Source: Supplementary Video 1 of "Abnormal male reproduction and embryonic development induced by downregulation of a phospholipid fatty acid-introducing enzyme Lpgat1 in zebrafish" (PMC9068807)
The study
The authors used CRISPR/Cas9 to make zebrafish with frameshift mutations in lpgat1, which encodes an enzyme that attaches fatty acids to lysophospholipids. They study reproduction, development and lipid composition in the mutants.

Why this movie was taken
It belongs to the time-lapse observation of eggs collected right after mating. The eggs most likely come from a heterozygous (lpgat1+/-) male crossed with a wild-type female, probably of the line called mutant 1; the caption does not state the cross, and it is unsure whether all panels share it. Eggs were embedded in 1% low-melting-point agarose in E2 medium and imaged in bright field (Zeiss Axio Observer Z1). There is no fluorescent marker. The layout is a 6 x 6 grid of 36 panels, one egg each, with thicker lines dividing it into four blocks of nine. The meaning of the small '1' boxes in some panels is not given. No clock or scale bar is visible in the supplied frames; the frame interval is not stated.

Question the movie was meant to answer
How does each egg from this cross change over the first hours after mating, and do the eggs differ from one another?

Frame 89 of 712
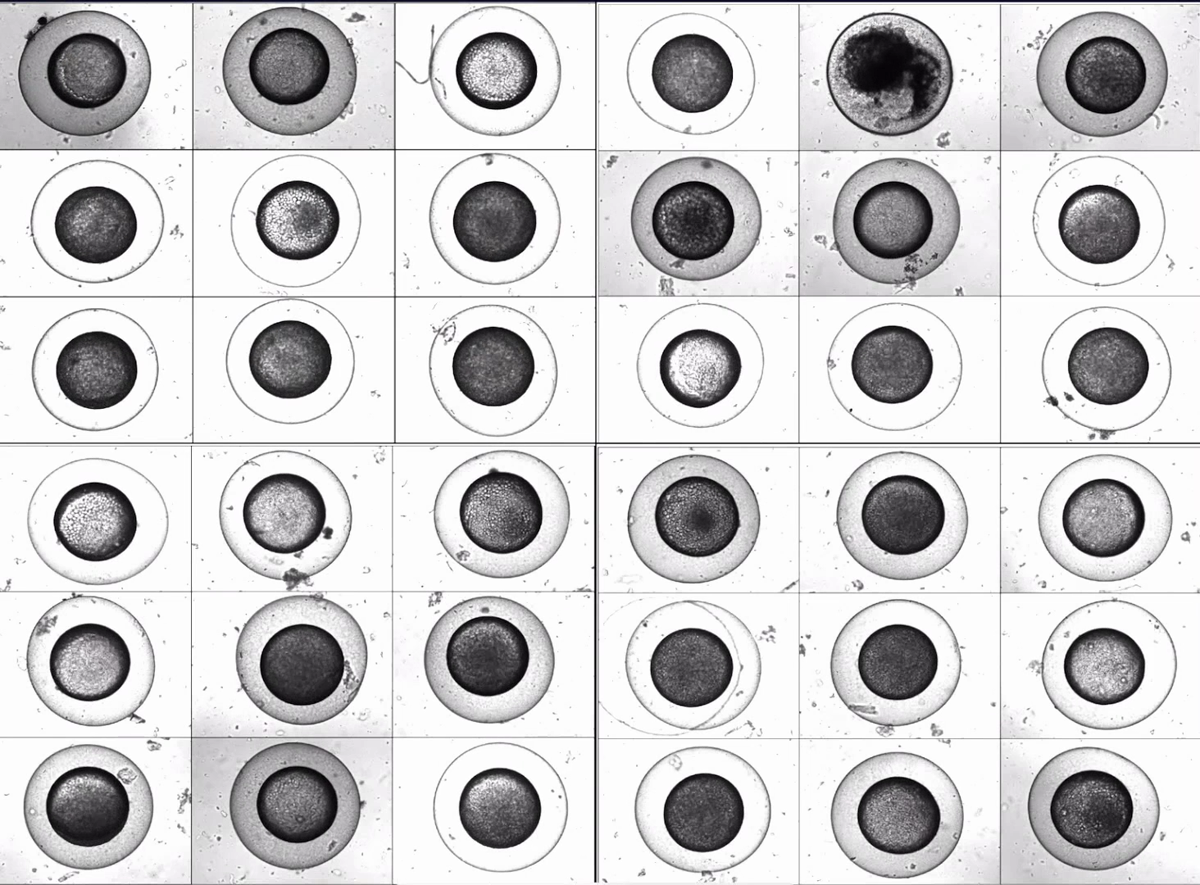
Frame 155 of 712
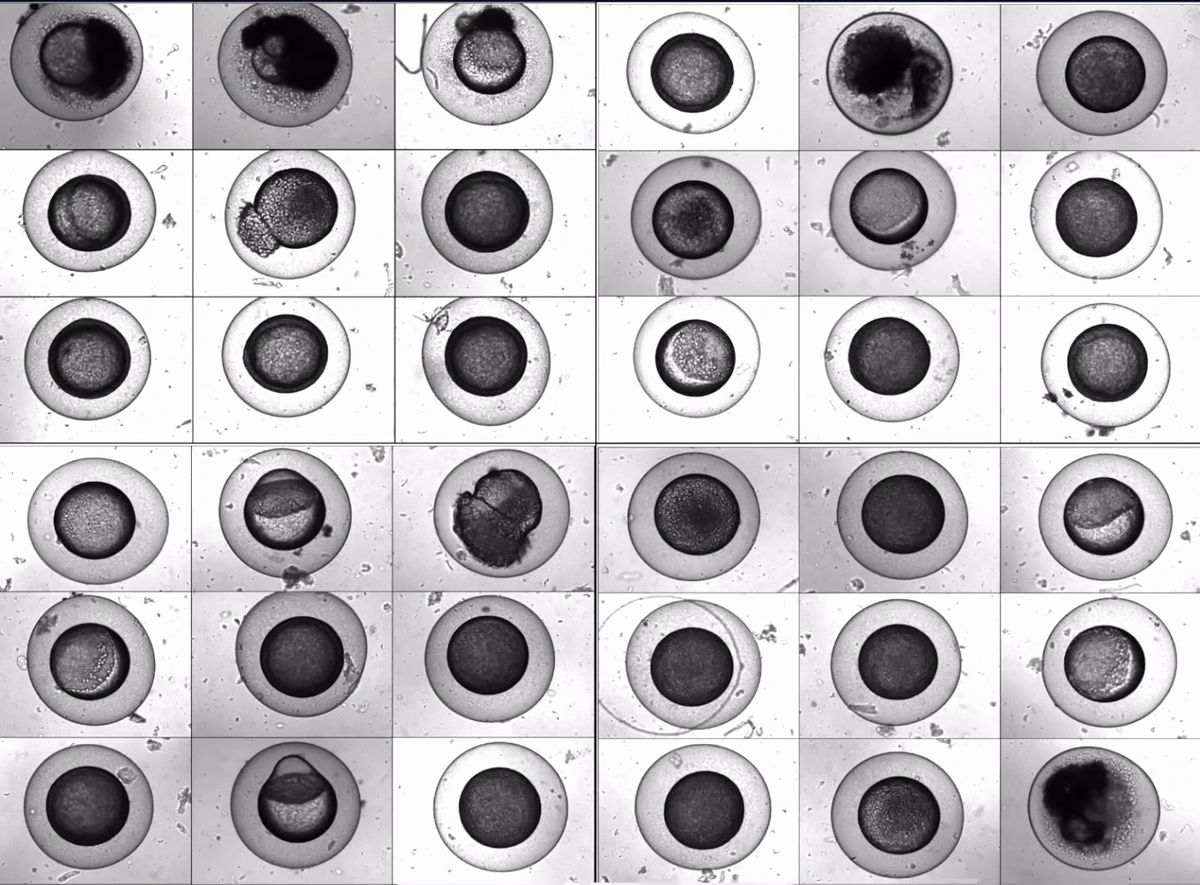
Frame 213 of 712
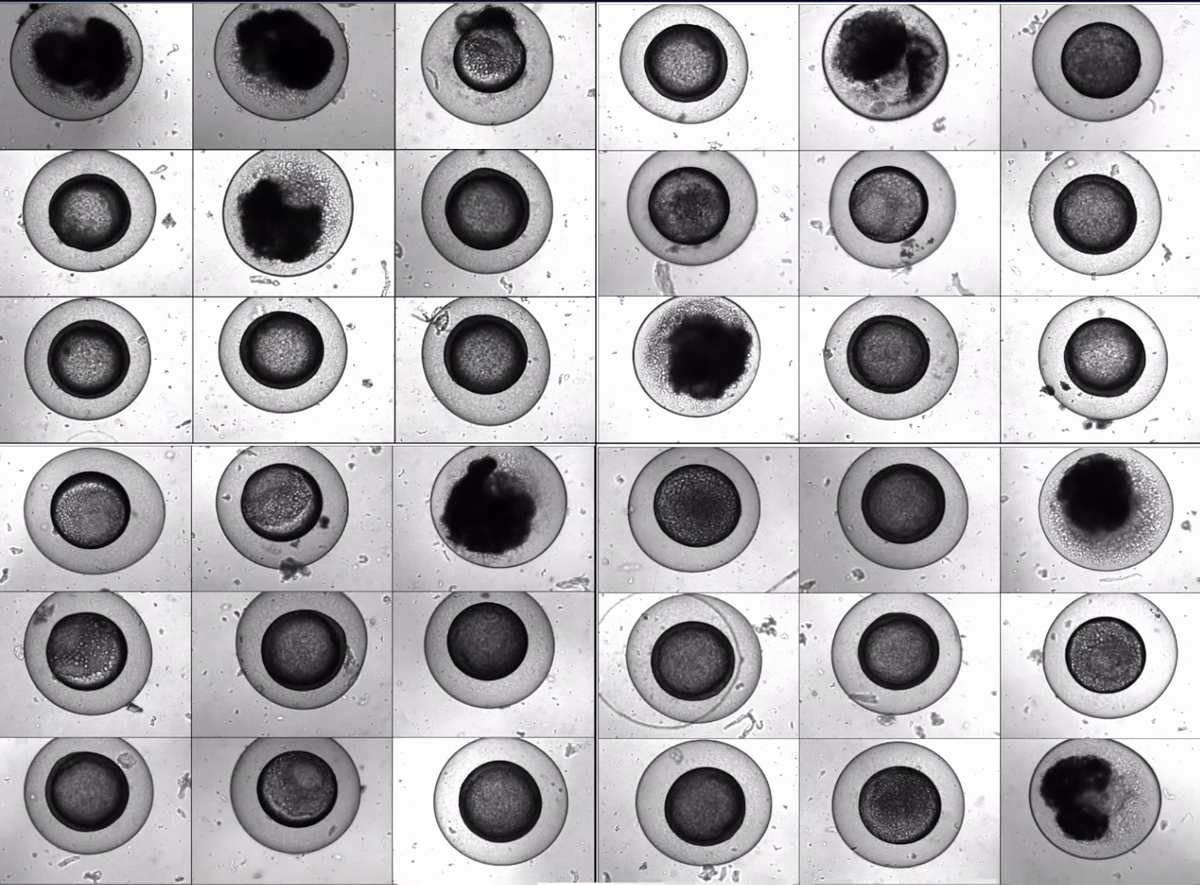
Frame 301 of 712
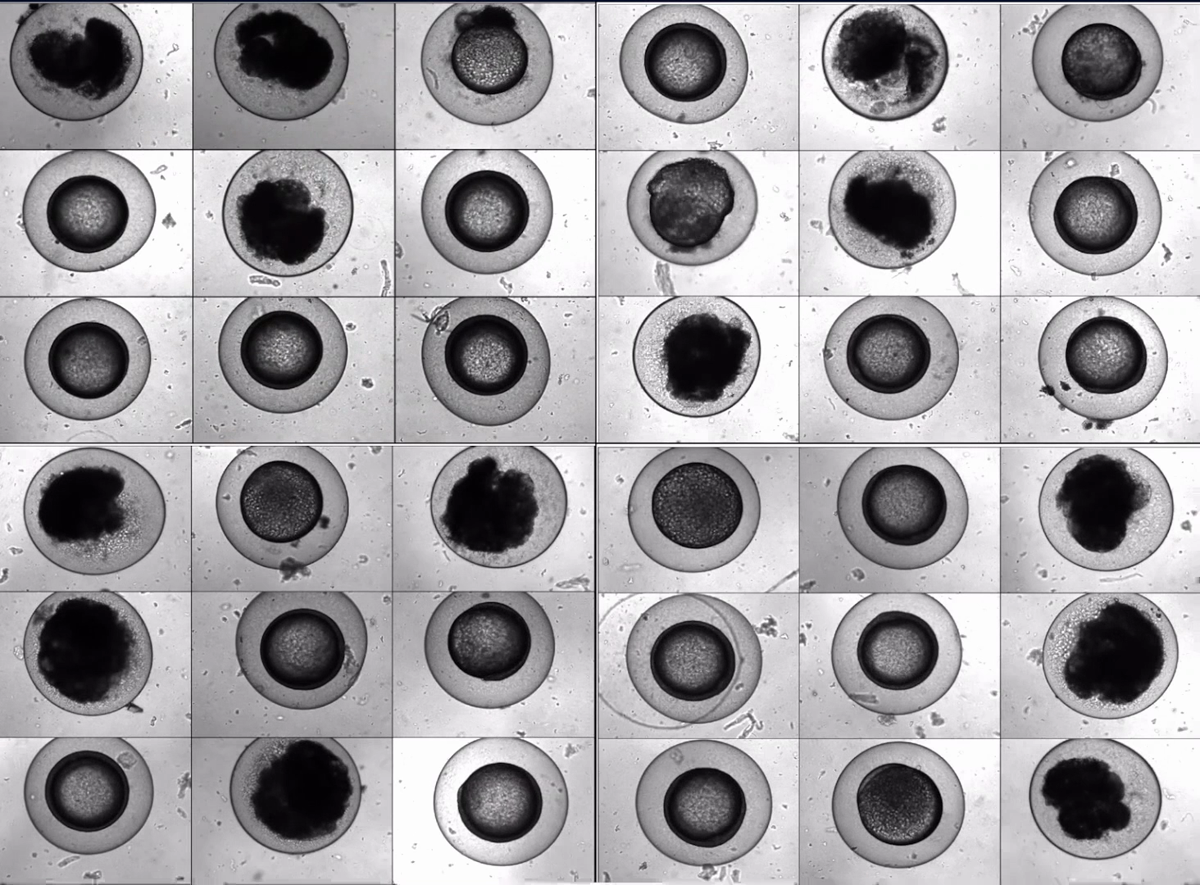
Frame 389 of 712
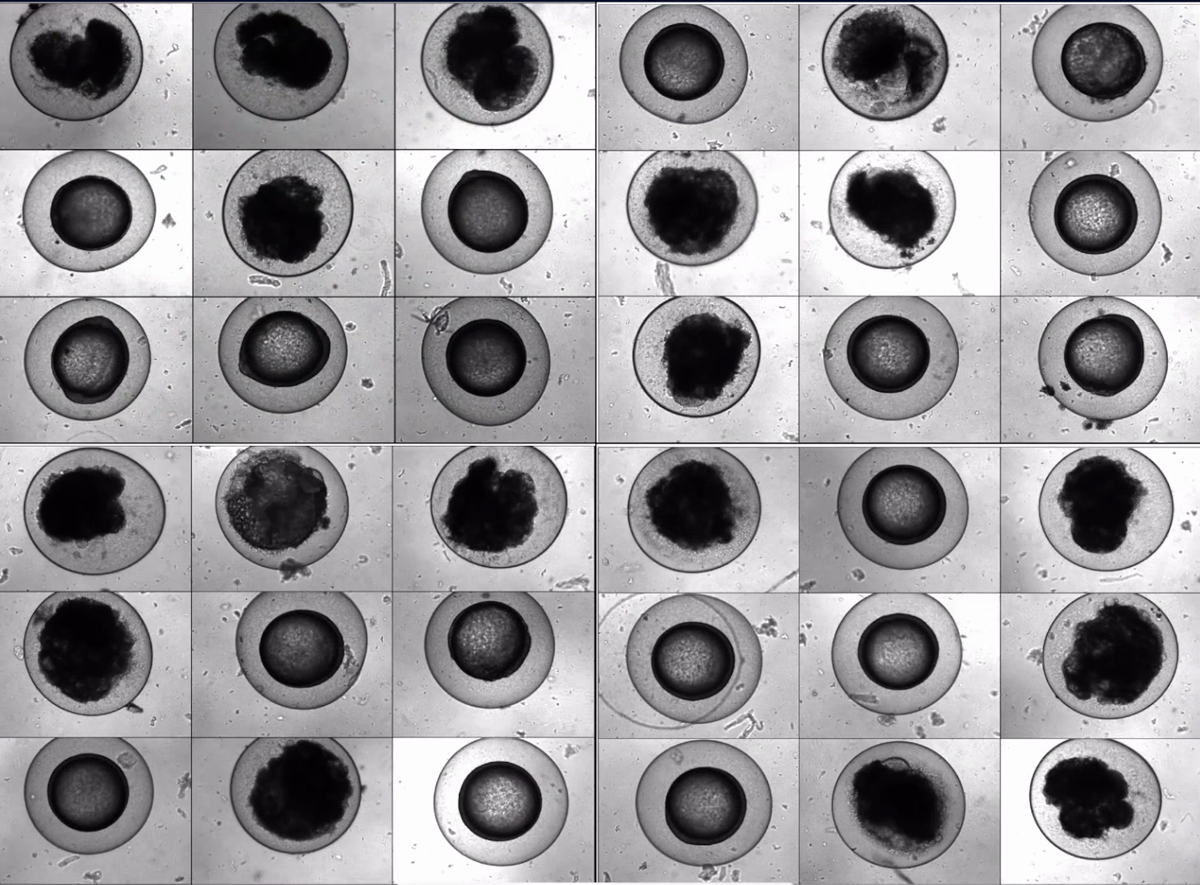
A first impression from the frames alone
All-or-none outcome: every rimmed embryo forms an axis and none is lost afterwards. Frames: 17 eggs gain a concentric rim, and all 17 later lengthen and form head and tail lobes. None bursts, stalls at the rim stage or forms a visibly grossly abnormal axis. All 18 collapses occur among rimless eggs. Inference: whatever divides this clutch acts before or around blastoderm formation (sperm delivery, fertilisation, activation or first cleavages), not during gastrulation. If the father is heterozygous and both sperm types fertilise equally, about half of the 17 would carry the mutant allele with no visible early cost. If mutant sperm fail, almost none would carry it. The movie cannot choose between these. Established: developing sperm usually share gene products through cytoplasmic bridges, so a strict failure of mutant sperm would be unusual and worth testing.

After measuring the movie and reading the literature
Eggs that start developing all form a body
Of 36 zebrafish eggs, probably fathered by males carrying one faulty lpgat1 copy, the 17 that had begun to develop all formed a body axis and the other 19 all failed, which the source paper already reports and attributes to probable failed fertilisation, a cause the movie itself does not test.

What the movie cannot test comes first: it has no control clutch, no nuclear marker and no genotypes, and opens after fertilisation and the first cleavages. Cause is therefore inferred.

What is seen is clear. Of 36 eggs, 17 end as ring-shaped embryos with end lobes, 18 as opaque collapsed masses, and one (1,6) stays round without an embryo. None of the 17 is lost, which still allows up to about 16% late loss. Opaque area separates the 17 from the 18 without overlap, though narrowly, and puts 1,6 among the developers. No gross axis defect is visible, but 5,3 cannot be scored.

The reader's timing needs correction. The rim is the growing embryo seen end-on, not the moment of decision. In 6 of 17 developers a dark granular cap is already visible in profile at frame 1. Interior brightness in that frame tracks later fate (AUC 0.935), but a threshold is wrong for 5 of 35 eggs, and the measure weakens in later frames. One egg is dead at the start. So the split precedes the movie for most eggs, not demonstrably for all.

Among 18 failed eggs intact at the start, 6 show a smooth clear cap in profile and 3 a partial one; 9 show none convincingly. The clear cap matches the paper's uncleaved eggs and its unfertilised ovules (Fig. 2A,D). That supports lack of cleavage; it does not show that sperm never entered. Eggs 1,6 and 2,4 are dark and granular from the start and might have cleaved and arrested.

The source paper already reports the finding and cites this movie: uncleaved eggs coagulate, and 'the rest of the eggs developed normally' to about 24 hours. Its coagulation curves flatten after 10-12 hours. Sperm of heterozygous males are less motile and more often have loose mid-pieces (Fig. 3), a plausible cause. It also answers the reader's open question: survivors were 48.1% wild type and 51.9% heterozygous, so mutant sperm alone do not explain the failures. The failure here, 19 of 36, is above the paper's lower average of about 35% (p=0.035) but not above 45%.

Nearest opened work is zebrafish spaca6, where unfertilised eggs are likewise recognised because they still resemble one-cell embryos, although heterozygous males there are normal. Nothing new remains beyond the per-egg count. Nuclear staining of one-hour siblings would test whether sperm enter the failed eggs.

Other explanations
1. Sperm enter but pronuclear fusion or first cleavage fails (about 15%). For: eggs would also look uncleaved. Against: squeezed, unfertilised ovules follow a similar course (Fig. 2C,D), though this does not exclude it. Untested: nuclear stain.
2. Only mutant-allele sperm fail (under 5%). For: 19/36 fits one half (95% CI 35-70%). Against: survivors in the paper are 48.1% wild type and 51.9% heterozygous. The embryos in this movie were not reported as genotyped.
3. Some failed eggs cleaved then arrested (about 30% for at least one of 19; about 5% as the main cause). For: 1,6 and 2,4 dark and granular at frame 1. Against: smooth caps in 6 of 18. Cells not resolved, so open for 9 eggs without a visible cap.
4. Embedding damage or a poor clutch as main cause (about 5%). For: no control in the movie; 1,5 dead at frame 1. Against: few coagulated eggs from wild-type fathers in time-lapse (Fig. 2C).
5. Artefact or circular grouping (under 5%). For: 'rimmed' is partly a name for 'developing'. Against: opaque area separates 17 developers from 18 collapsed eggs, and frame-1 brightness predicts fate in 30 of 35.

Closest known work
PMC9068807 (opened, source): same finding, larger n, controls, survivor genotypes. Nothing is left as new beyond the per-egg count 17/19 and 0 of 17 lost.
PMC8762341 (passages opened), zebrafish spaca6: at about 3 h fertilised embryos are about 1000-cell and unfertilised eggs resemble one-cell embryos; same two-outcome scoring. Differs: homozygous males sterile, heterozygous males normal.
PMC6334976 (passages opened), taz: most eggs of mutant mothers stay at one cell, a few cleave irregularly. Differs: maternal micropyle defect.
PMC8989947 (abstract opening only): DCST1/2 needed in fish sperm.
PMC8892159, PMC10285227 (abstract openings only): LPGAT1 and stearate in phospholipids.

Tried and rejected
Opaque area as sole scorer: separates 17 from 18 narrowly and misplaces 1,6. Frame-1 brightness as a fate test: wrong for 5 of 35 and weaker later. Looking for cells or furrows in 1,6 and 2,4 by enlargement: not resolved. Frame differences: low-change stretches at start and end and a burst near frames 151-171 with shifted panels; fate counts unaffected. Hours per frame: not assigned. The high 19/36 is not claimed: cross and egg selection unknown. One script failed on syntax. My first version gave the jump range loosely and listed cap eggs without a denominator; both corrected.

